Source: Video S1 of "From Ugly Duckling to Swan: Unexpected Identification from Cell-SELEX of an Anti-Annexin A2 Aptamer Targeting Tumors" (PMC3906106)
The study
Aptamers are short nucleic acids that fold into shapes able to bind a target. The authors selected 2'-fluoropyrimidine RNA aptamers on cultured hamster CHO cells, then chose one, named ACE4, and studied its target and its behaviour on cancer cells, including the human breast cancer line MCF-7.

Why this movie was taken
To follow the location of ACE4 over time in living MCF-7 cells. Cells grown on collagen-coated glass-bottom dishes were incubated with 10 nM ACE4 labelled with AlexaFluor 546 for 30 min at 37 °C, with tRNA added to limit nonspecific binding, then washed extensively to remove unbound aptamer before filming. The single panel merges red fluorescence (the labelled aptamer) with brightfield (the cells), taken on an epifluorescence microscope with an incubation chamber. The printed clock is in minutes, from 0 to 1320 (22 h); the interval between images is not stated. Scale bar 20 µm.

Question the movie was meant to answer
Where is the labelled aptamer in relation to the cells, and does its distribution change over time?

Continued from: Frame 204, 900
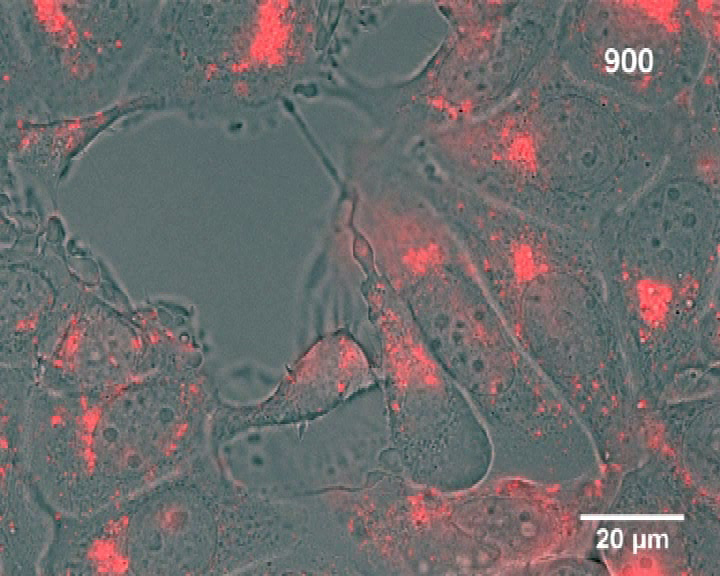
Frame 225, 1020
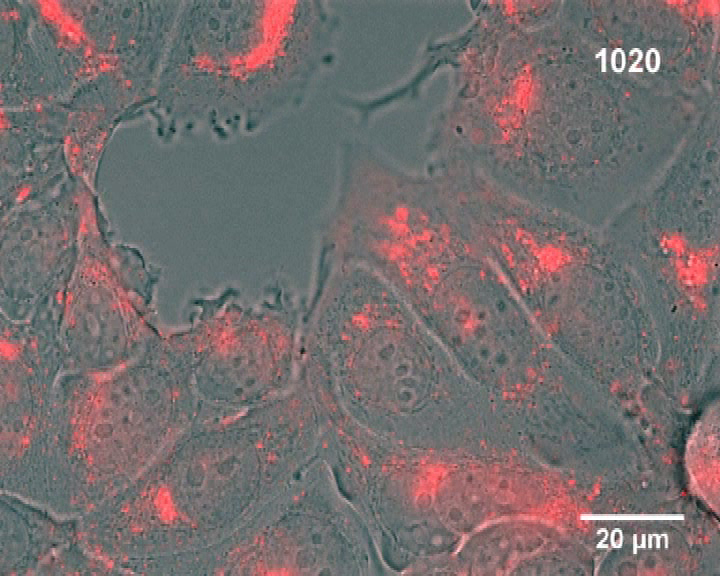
The likely daughters of the central cell have respread along the lower edge of the tear. Where the narrow, granule-filled cell and the spiky-edged body lay at 900, two flat cells had appeared by 960, with ACE4 puncta gathered near where they meet. At 1020 each has a clear nucleus and its own puncta. The granules have gone, as expected if chromosomes decondensed in reforming nuclei. In other cultured cells, daughters respread along retraction fibres into their mother's footprint (PMC7614879). With the two small nucleated cells at left, four cells now stand where the pair was, which supports two divisions, although cleavage was not seen and a neighbour could have moved in.

Scalloped, dark margins along the gap suggest ruffling, probably actin-driven. The beaded strand thinned and then disappeared as the nearby cell kept a broad edge on the gap. The opening persists and remains unlabelled.

ACE4 stays vesicular: the upper central mass has become a crescent along its nucleus, while the cluster in the cell at far right broke into coarser clumps. A round, refractile, hazily labelled cell has appeared at the right edge, possibly mitotic or detaching. Most contacts remain pale.

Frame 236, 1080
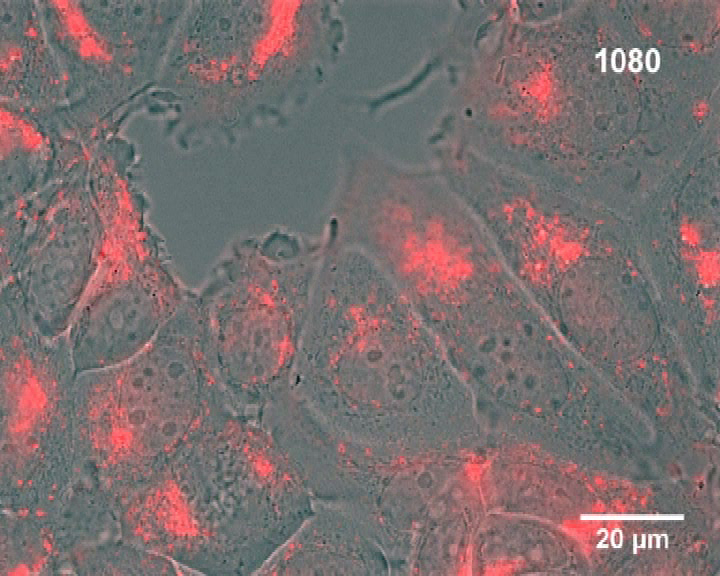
The cells around the tear are closing it mainly by spreading inward. The lower and left margins have moved well into the gap and the upper one more modestly, all with scalloped, ruffled edges that suggest actin-driven protrusion; the open area in view fell from about 1,600 to 1,200 µm² in the hour. At the left margin, the thin, stretched cytoplasm has broadened into a region packed with ACE4 puncta, probably as vesicles followed the advancing cell body.

In the cell just right of the gap, loose clumps have regathered into a hazy mass, and the spot over its nucleus is gone, which again favours overlying vesicles over nuclear entry.

In the lower-left cell, a field of dark granules has replaced the clear nuclear outline, with ACE4 clusters on opposite sides. This is probably early mitosis: the same texture appeared in the paired cells before each was replaced by two smaller cells. The round cell at the right edge is no longer visible; it may have moved, flattened or detached. Most contacts remain pale, although one near the bottom now carries a thin labelled line and a bright focus.

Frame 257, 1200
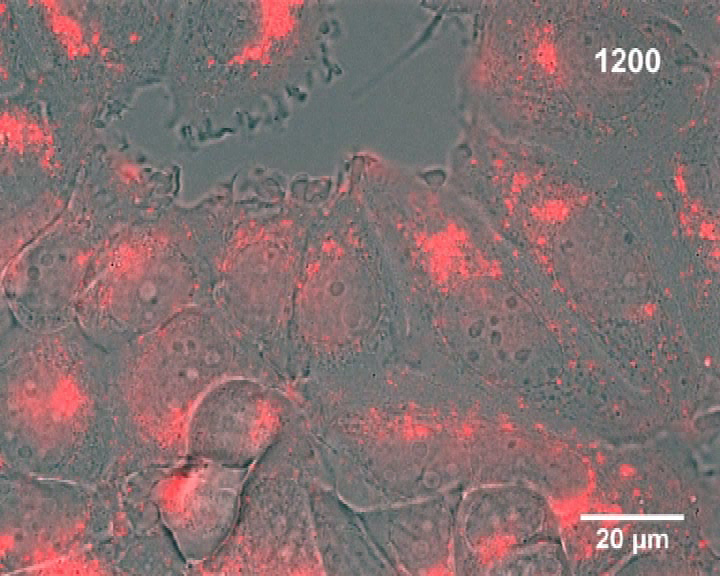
The lower-left cell has divided, and both daughters carry ACE4. It rounded up within a sharp, curved border by 1140, keeping the granular field centrally with ACE4 clusters on opposite sides. By 1200 two smaller rounded cells lie in its place, meeting at a straight contact, each with one cluster. The granules were therefore probably condensed chromosomes, and the clusters probably vesicles gathered near the spindle poles. In other mammalian cells recycling and early endosomes cluster around the poles, whereas lysosomes disperse at mitotic entry (PMC4756281), but no marker tells these apart here. Splitting the vesicles between daughters would dilute ACE4 per cell without the cells releasing it.

The lower and left cells have advanced into the tear as a broad, scalloped front, probably by actin-driven ruffling, while the upper margin moved little. At the bottom, the labelled contact has become pale, so its signal was not lasting surface return.

Diffuse label over several nuclei now clearly exceeds that over their thin outer cytoplasm, unlike in the first eight hours. Out-of-focus vesicles or autofluorescence through the thickest part of the cell are likely causes; dye released from degraded RNA cannot be excluded.

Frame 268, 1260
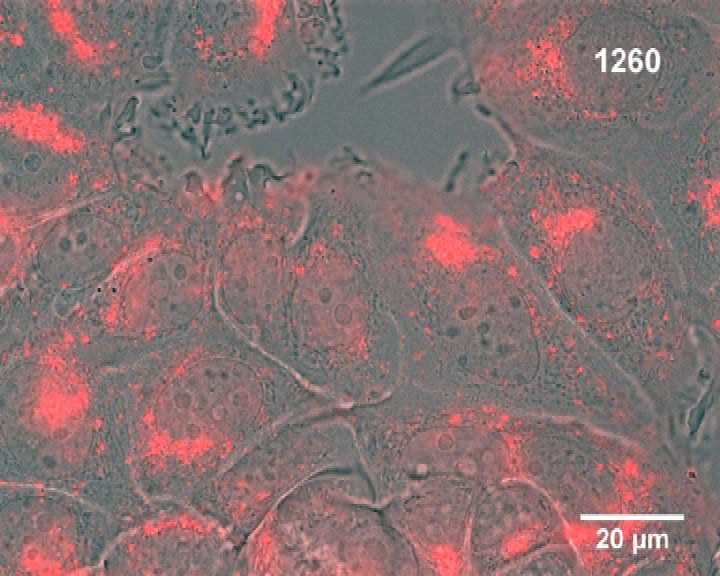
The two daughters have probably begun to flatten back into the sheet after division, rebuilding their adhesions. Their rounded, refractile bodies are gone, replaced by flatter cells with fresh pale contacts. One carries scattered puncta and the lower one an arc of ACE4, although rearranging neighbours leave their identities uncertain. The neighbour they had overlapped now shows a clear nucleus, with its hazy label resolved into a crescent below it, so both flattening and focus may contribute.

At the bottom, a large cell with a sharp, curved border and coarse central texture now bulges among its neighbours. It resembles the lower-left cell before that divided, so it is probably rounding for mitosis, though individual chromosomes are not resolved.

Around the tear, the upper and lower-left margins have advanced behind ruffles, while the right and lower-right margins have drawn back slightly, so closure is uneven but the open area still shrank. ACE4 remains mainly vesicular, with compact clusters right of the gap. The new contacts are largely unlabelled. Diffuse signal still lies over several nuclei; without optical sections, it cannot show entry.

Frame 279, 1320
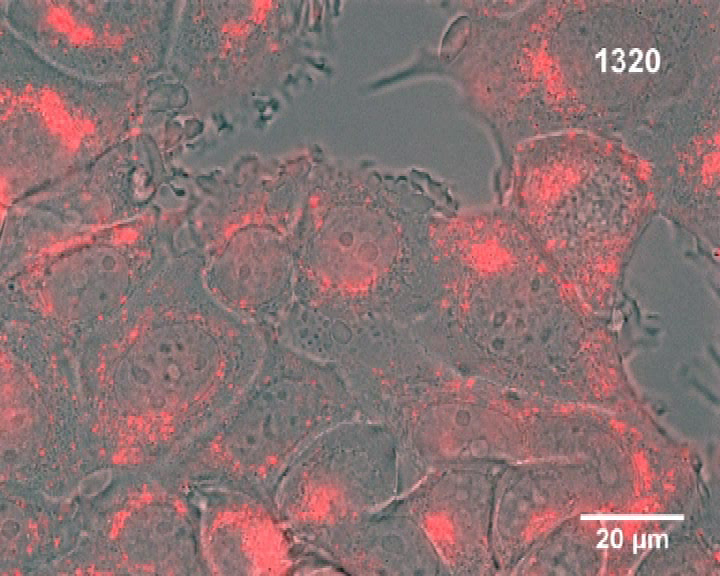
Twenty-two hours after the wash, the cell right of the tear has probably entered mitosis, still carrying ACE4 in vesicles. It has shrunk within a sharp, curved border, and a coarse granular field has replaced its nuclear outline, with ACE4 puncta largely around it. The lower-left cell looked the same before dividing, so condensed chromosomes are likely, although contraction under stress remains possible. A new unlabelled gap of about 230 µm² has opened on its outer side, probably because rounding and a retracting neighbour pulled the cells apart.

At the bottom, the bulging cell has probably divided: its coarse texture is gone, and two smoother rounded cells now lie side by side near its position, each with one ACE4 cluster, though no furrow was caught.

Tear closure has stalled: the ruffled upper margin has retreated slightly, and the right edge is smooth and concave, suggesting tension.

Across the movie, surface ACE4 was largely lost, and what remained lay mainly in lasting, mobile vesicles. Diffuse label over several nuclei rose above that of the thin outer cytoplasm late on; overlying vesicles, autofluorescence or freed dye could explain it, so nuclear entry is unproven. Whether the RNA stays intact is unknown.

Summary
MCF-7 cells bind ACE4 at the plasma membrane, lose much of it within an hour, and hold the rest in vesicles, probably after endocytosis, that they continually reposition. At 0 min ACE4 outlined cell borders, with small puncta already present after the 30 min incubation. Overall label above the cell-free background fell to about a third by 60 min, without a matching gain in puncta. By 120 min most remaining label lay in clusters, often beside nuclei, and by 240 min most contacts were pale. From 240 to 1320 min the clusters compacted, spread and regathered out of step between cells, probably through microtubule motors and changing cell shape.

The cells also kept dividing and remodelling. Nuclei gave way to chromosome-like granules in an upper-right cell (480–540), the paired cells (780–840), a lower-left cell (1080–1140) and a cell beside the tear (1320). The lower-left cell clearly became two labelled daughters by 1200; the paired cells probably divided by 900, as the sheet tore open around them. Ruffled margins partly closed the tear by 1260, then closure stalled.

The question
ACE4 starts mainly at the cell surface. Its distribution changes: most surface label disappears, and the remainder lies mostly in apparently intracellular vesicles for 22 h. Clock 0 shows the labelled borders, 30 and 60 the loss, 120 and 240 the clusters, and 540, 900 and 1320 retention.

The movie only partly shows where ACE4 goes. Internalisation, dissociation, recycling and bleaching could all contribute to surface loss and are not separated. Without compartment markers, endosomes and lysosomes cannot be told apart; without optical sections, some puncta could lie on the membrane. Diffuse signal over nuclei was near background at 60–480 but exceeded that of outer cytoplasm in several cells at 1200–1320. Out-of-focus vesicles, autofluorescence or freed dye could explain it; nuclear entry is unproven. The field's background also rose, so late brightness is not a measure of uptake. The dye cannot show that the RNA is intact, and no control aptamer is shown to establish specificity.

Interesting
1. Vesicle clusters compact and disperse reversibly, out of step between neighbours (the lower-right cell at 240, 300 and 360). Lysosomes are known to move both ways, through kinesin and dynein (PMC9452499), but cell-shape change could also contribute. I am confident of the rearrangement, not of its cause. Fast confocal imaging with LAMP1 and microtubule markers, plus nocodazole or dynein inhibition, would test it.

2. A dividing cell held ACE4 clusters on opposite sides, and each daughter received one (1140–1200); probable daughters of other cells also carried label. Division may dilute ACE4 without release. I am fairly sure of this division, less so of the others. Endosomes can gather at spindle poles (PMC4756281), but that link is a guess here. A DNA and tubulin marker, with label measured per daughter, would test it.

3. The sheet tore where the paired cells were probably in mitosis (780–900), and the likely daughters then respread along the gap. Mitotic rounding in a thin sheet could have opened it; phototoxicity or aptamer-related stress could have helped. My confidence in the divisions is moderate, in the cause of the tear low. Unlabelled and unilluminated controls, with DNA and caspase reporters, would separate these.

